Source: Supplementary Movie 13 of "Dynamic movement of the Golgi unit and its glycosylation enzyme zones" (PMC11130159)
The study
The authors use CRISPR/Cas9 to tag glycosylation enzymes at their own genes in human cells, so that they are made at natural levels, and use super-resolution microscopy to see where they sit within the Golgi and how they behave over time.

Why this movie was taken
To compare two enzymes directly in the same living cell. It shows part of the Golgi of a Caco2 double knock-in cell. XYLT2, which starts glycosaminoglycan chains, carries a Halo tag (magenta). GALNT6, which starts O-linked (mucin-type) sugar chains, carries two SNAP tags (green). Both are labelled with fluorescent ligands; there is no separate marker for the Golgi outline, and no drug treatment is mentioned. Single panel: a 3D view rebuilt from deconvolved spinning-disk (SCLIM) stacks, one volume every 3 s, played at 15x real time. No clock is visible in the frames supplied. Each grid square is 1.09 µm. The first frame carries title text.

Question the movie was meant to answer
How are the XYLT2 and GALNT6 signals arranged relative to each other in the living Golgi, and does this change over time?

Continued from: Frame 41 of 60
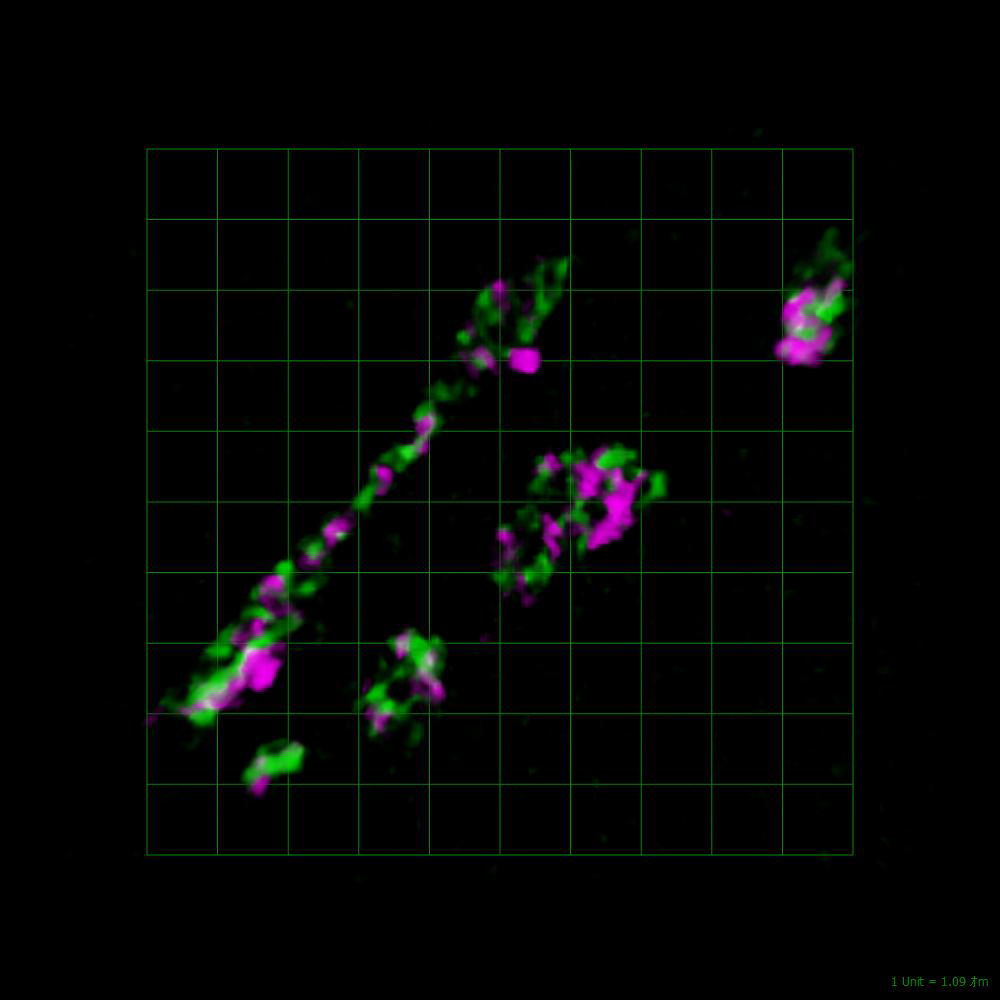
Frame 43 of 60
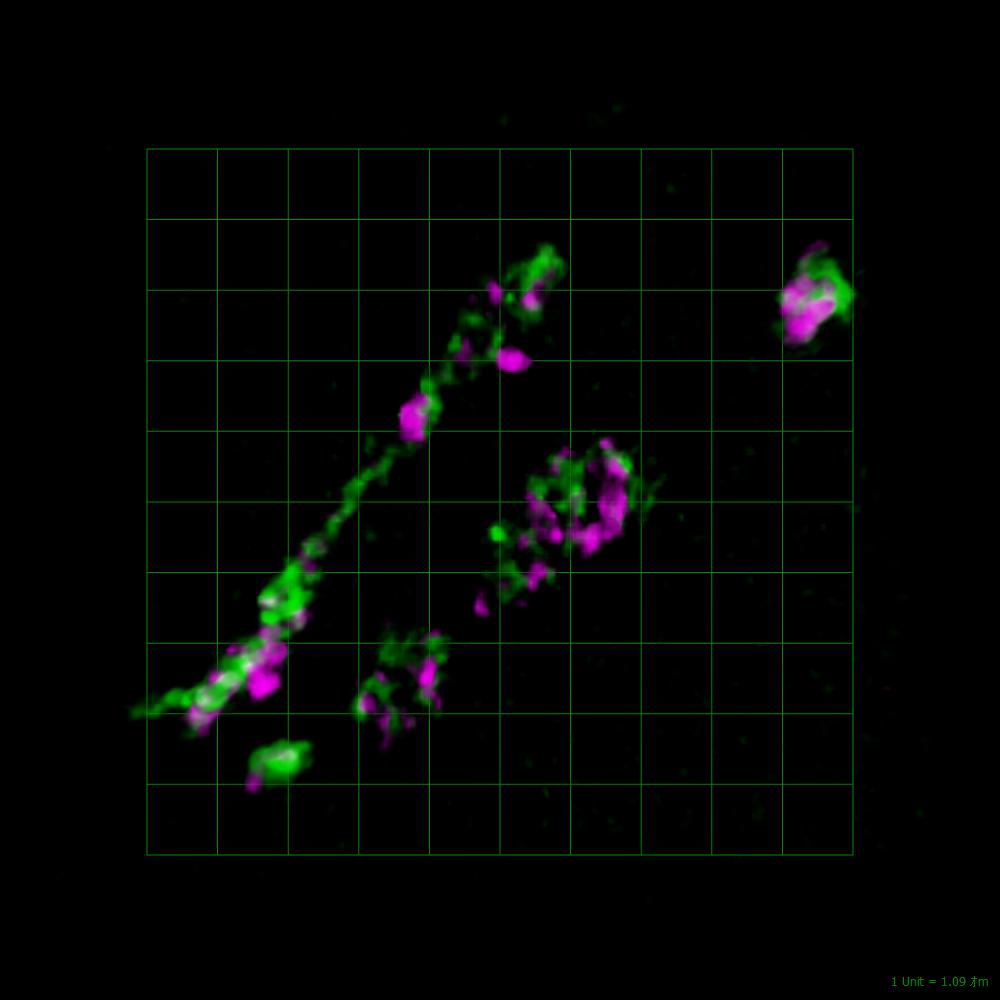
The Golgi re-forms a compact XYLT2 domain on the ribbon's upper neck, probably within 3 s if each frame is one volume. It brightens where the thin streak lay and grows to over 0.5 µm long beside GALNT6. Such rapid recovery in place weakens my suggestion that XYLT2 had spread along the membrane and favours a retained domain turning in projection, although reclustering is possible. Below it, the alternating beads give way first to faint GALNT6 fragments, then to a continuous GALNT6 strand with little XYLT2, so they were not lasting units.

In the formerly boxed piece, XYLT2 opens from a dense cluster into an arc around the GALNT6 mesh. Another XYLT2 spot lies beyond its tip, but its origin and destination cannot be followed. The lower ribbon sends out a thin GALNT6 process about 1 µm long, possibly a tubule, though faint signal was there earlier. The ribbon's upper-end XYLT2 body shifts slightly toward a GALNT6 strand, consistent with tethering.

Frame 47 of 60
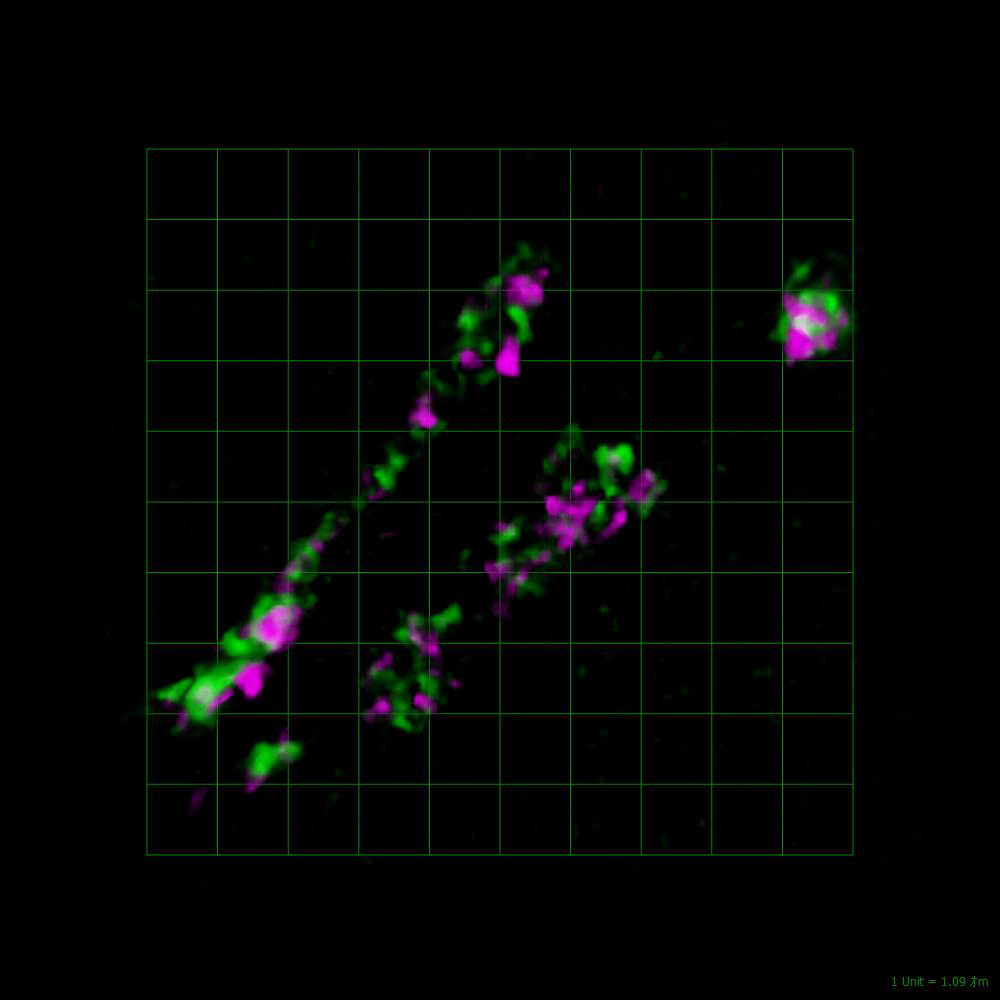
The Golgi keeps its larger XYLT2 domains beside GALNT6 membrane over about 12 s, if each frame is one volume. The upper-neck XYLT2 body nearly vanishes as GALNT6 occupies its place, then returns there over two volumes, smaller than before. Such return again favours a retained domain turning in projection, though reclustering is possible. The bright body at the ribbon's upper end stays close to place and briefly shows a thin XYLT2 link to the ribbon, the best evidence so far for a tether.

In the formerly boxed piece, XYLT2 forms a band nearly 1 µm long at the tip, near last volume's detached-looking spot, so that spot may have been attached. The lower ribbon's thin GALNT6 process is gone by the next volume, weakening the tubule reading, and a second XYLT2 patch finally appears there, overlapping GALNT6.

An XYLT2 speck well away from the ribbon is seen in two successive volumes, about 0.9 µm apart. It could be one carrier moving at 0.3 µm/s or two unrelated spots.

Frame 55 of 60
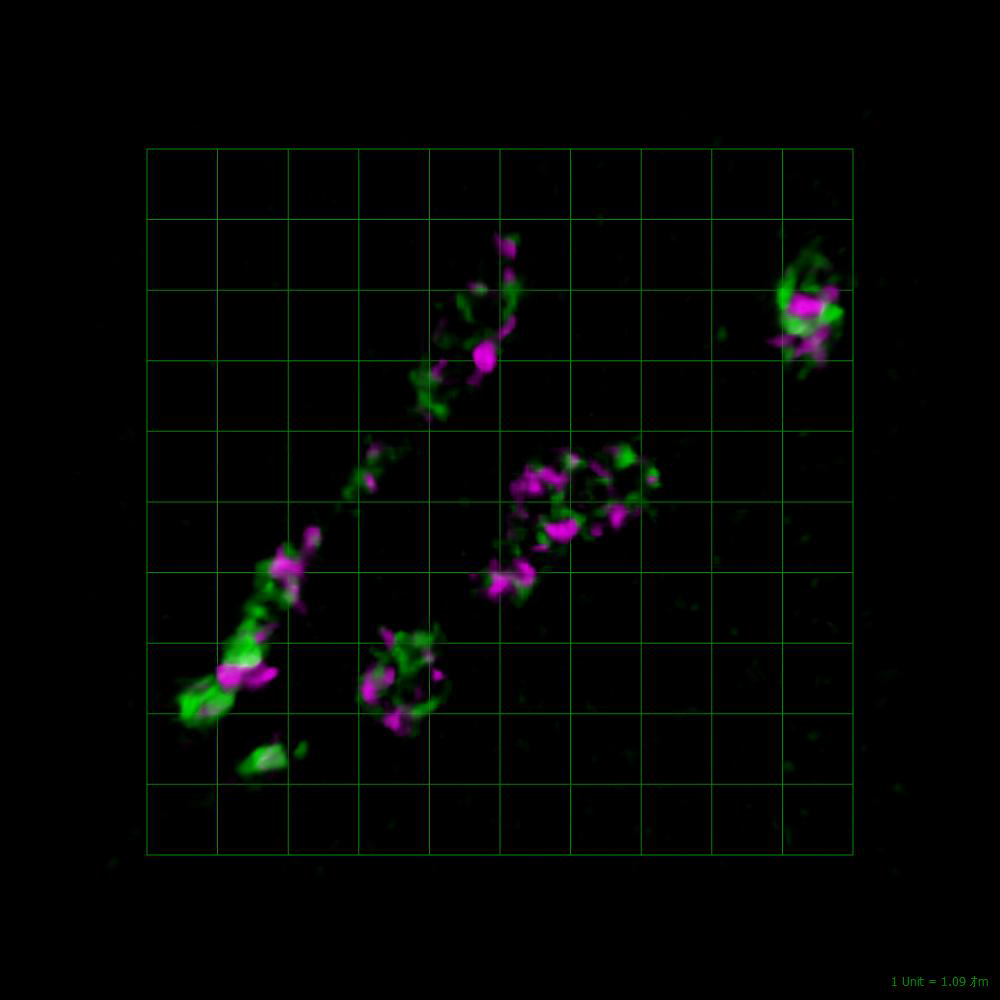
The Golgi continues to reshape its XYLT2 domains against GALNT6 membrane, without lasting merger, over about 24 s. The bright XYLT2 body at the ribbon's upper end briefly flattens, re-forms higher up, then slides back about 0.5 µm over the last 12 s while staying compact. This bounded wandering fits a domain tethered in membrane, though its identity through the flattening is uncertain.

Beside the lower ribbon, another XYLT2 body, 0.2–0.4 µm across, holds its place within about 0.2 µm for six volumes, mostly clear of visible GALNT6. It then thins to a faint streak, and in the last volume XYLT2 forms a bar about 0.9 µm long from that place across the ribbon, between GALNT6 areas. This is more evidence that such bodies are attached to the Golgi and can rejoin it.

The upper-neck XYLT2 body fades, returns about 0.4 µm higher, then is gone in the last two volumes, so retention there is less firm than I proposed. In the large piece beside the ribbon, XYLT2 passes from dense clusters to separate patches around a loosely woven centre; the neighbouring piece also opens into a ring. A cisternal rim or a unit seen face-on could produce these rings, as could domain splitting.

The distant XYLT2 speck is followed by a faint smear touching the small GALNT6 piece, another 0.9 µm on in 3 s. It may be a carrier arriving, but that piece often bears an XYLT2 spot there, so delivery is unproven.

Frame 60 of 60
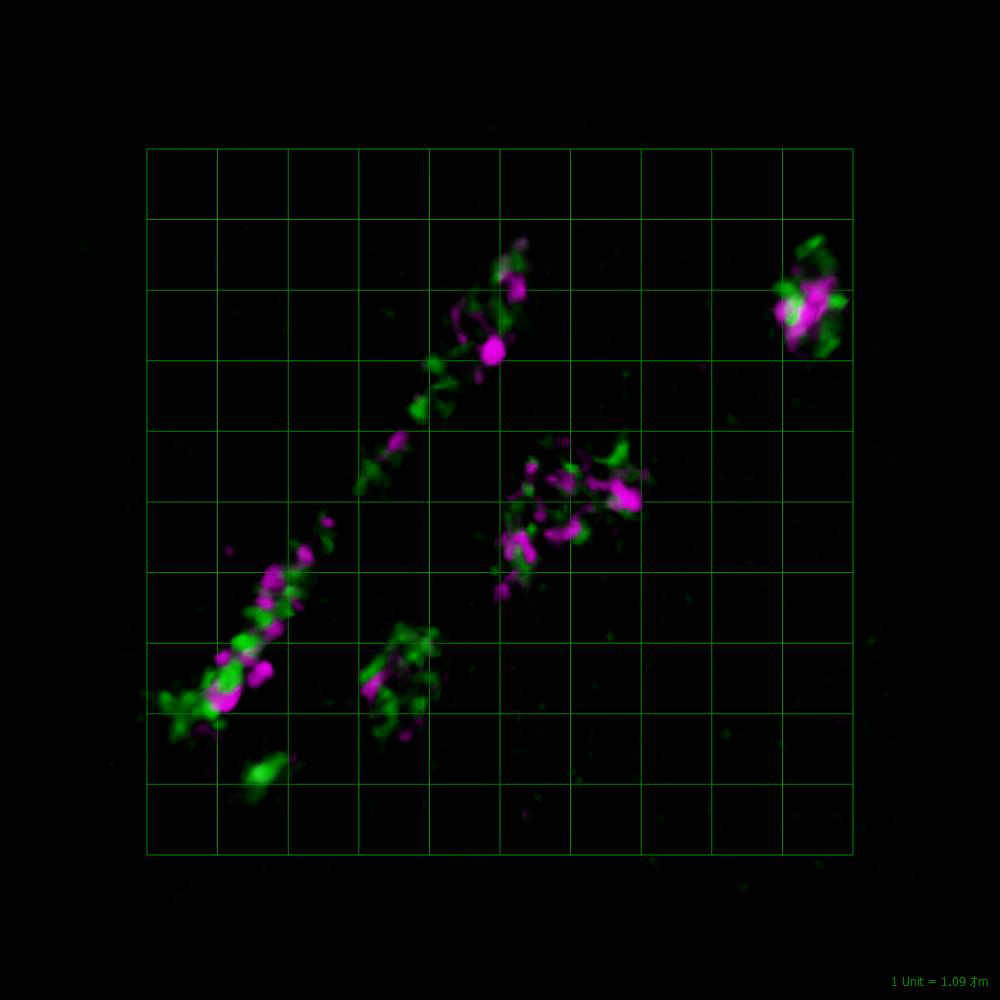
The Golgi ends the movie with XYLT2 and GALNT6 still in adjoining, mostly separate domains, after another 15 s of reshaping. The bright XYLT2 body at the ribbon's upper end stretches, moves back and forth by up to about 0.4 µm between volumes, then rounds up within 0.2 µm of where it began: further bounded motion, as expected of a tethered domain.

On the lower ribbon, the XYLT2 bar splits into patches flanking GALNT6, overlaps it partly, then resolves into small alternating domains. Those beads have been short-lived before, so lateral sorting and tilting cisternae both remain possible. The small GALNT6 piece also loses most of its XYLT2. In the isolated piece far from the ribbon, XYLT2 forms a core flanked by GALNT6 throughout, widening to about 1 µm, perhaps nested cisternal zones seen face-on.

Over the whole movie, the enzymes' segregation outlasts individual domain shapes. Both signals have faded by about a third, probably by bleaching, so thinner membranes and more gaps need not mean fragmentation, and weaker overlap need not mean better sorting. Without cis, trans or membrane markers, the movie cannot show whether domains share a cisterna, or prove carrier transport between them.

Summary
The Golgi of this Caco2 cell keeps two chain-starting enzymes in adjoining, mostly separate domains while its membranes reshape. XYLT2 starts glycosaminoglycan chains on proteoglycan core proteins, and GALNT6 starts mucin-type chains. Separation could help decide which chain a passing protein receives, but no cargo is seen here.

Frames 1–20 hold one volume; every later frame is a new one, so the moving part lasts 2 min. By 27 s (frame 29) the large XYLT2 domain in the boxed piece has become branched. At 51 s (frame 37) it has broken into several compact bodies; at 69 s (frame 43) it forms an arc around a GALNT6 mesh. By about 66 s the isolated two-lobed piece has shortened from 2.6 to about 1.5 µm. The upper-neck XYLT2 body fades and returns, then is lost by about 105 s (frame 55). At 120 s (frame 60) XYLT2 looks more fragmented, but still lies mostly beside GALNT6. Both signals fade by about a third, which exaggerates gaps and losses. Lateral sorting, membrane flow or tilting cisternae could each contribute.

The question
XYLT2 forms patches beside, between or partly enclosed by GALNT6 membrane. Overlap is uneven: slight in the boxed piece, substantial on the lower ribbon and in the isolated piece. The arrangement is present in frame 1 and persists through frames 29, 37, 43 and 60, although domains change shape within seconds. Comparing equal areas of the brightest signal, so that fading matters less, about one seventh of XYLT2 overlaps GALNT6 both early and late: segregation neither builds up nor breaks down. The movie therefore answers partly. It clearly shows segregation outlasting domain shape over 2 min in one cell region. It does not show whether domains belong to one cisterna or several, or how much overlap is projection, because cis, trans and membrane markers are absent. Other cells' ministacks show two enzymes can occupy partly distinct domains within the cisternal interior (PMC6294550). Enzyme transfer between pieces is not shown either; in the study's companion bleaching movie, bleached regions containing separate Golgi units regained only about a tenth of their neighbours' GALNT6 level in the first few minutes, so large transfers within 2 min are unlikely for that enzyme.

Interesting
First, compact XYLT2 bodies stand beside the ribbon with little or no GALNT6 yet do not leave. The one at the upper end stays within about 1.2 µm (frames 29–60), shows a thin link at frame 44 and dims at frames 35–36; another on the lower ribbon holds still from frames 48 to 53, then a bar of XYLT2 joins its place to the ribbon. They may be tethered domains rather than departing carriers; I am moderately confident. A membrane marker, faster imaging and photobleaching would test continuity.

Second, Golgi pieces differ in enzyme balance: the small piece is usually GALNT6-rich with at most a modest XYLT2 spot, whereas the formerly boxed piece holds abundant XYLT2. The isolated piece's XYLT2 share rises from about a third to nearly half as it shortens, so apparent balance can also change with orientation or fading. Per-piece ratios in rotated 3D data with cis and trans markers, across many cells, would help.

Third, the large XYLT2 domain passes from compact to arc to scattered patches (frames 1, 43, 60), yet its piece keeps roughly a quarter to a third of all visible XYLT2 for most of the movie. That favours redistribution or reorientation inside the piece over export; I cannot separate those two. Viewing the same 3D data from other angles would.

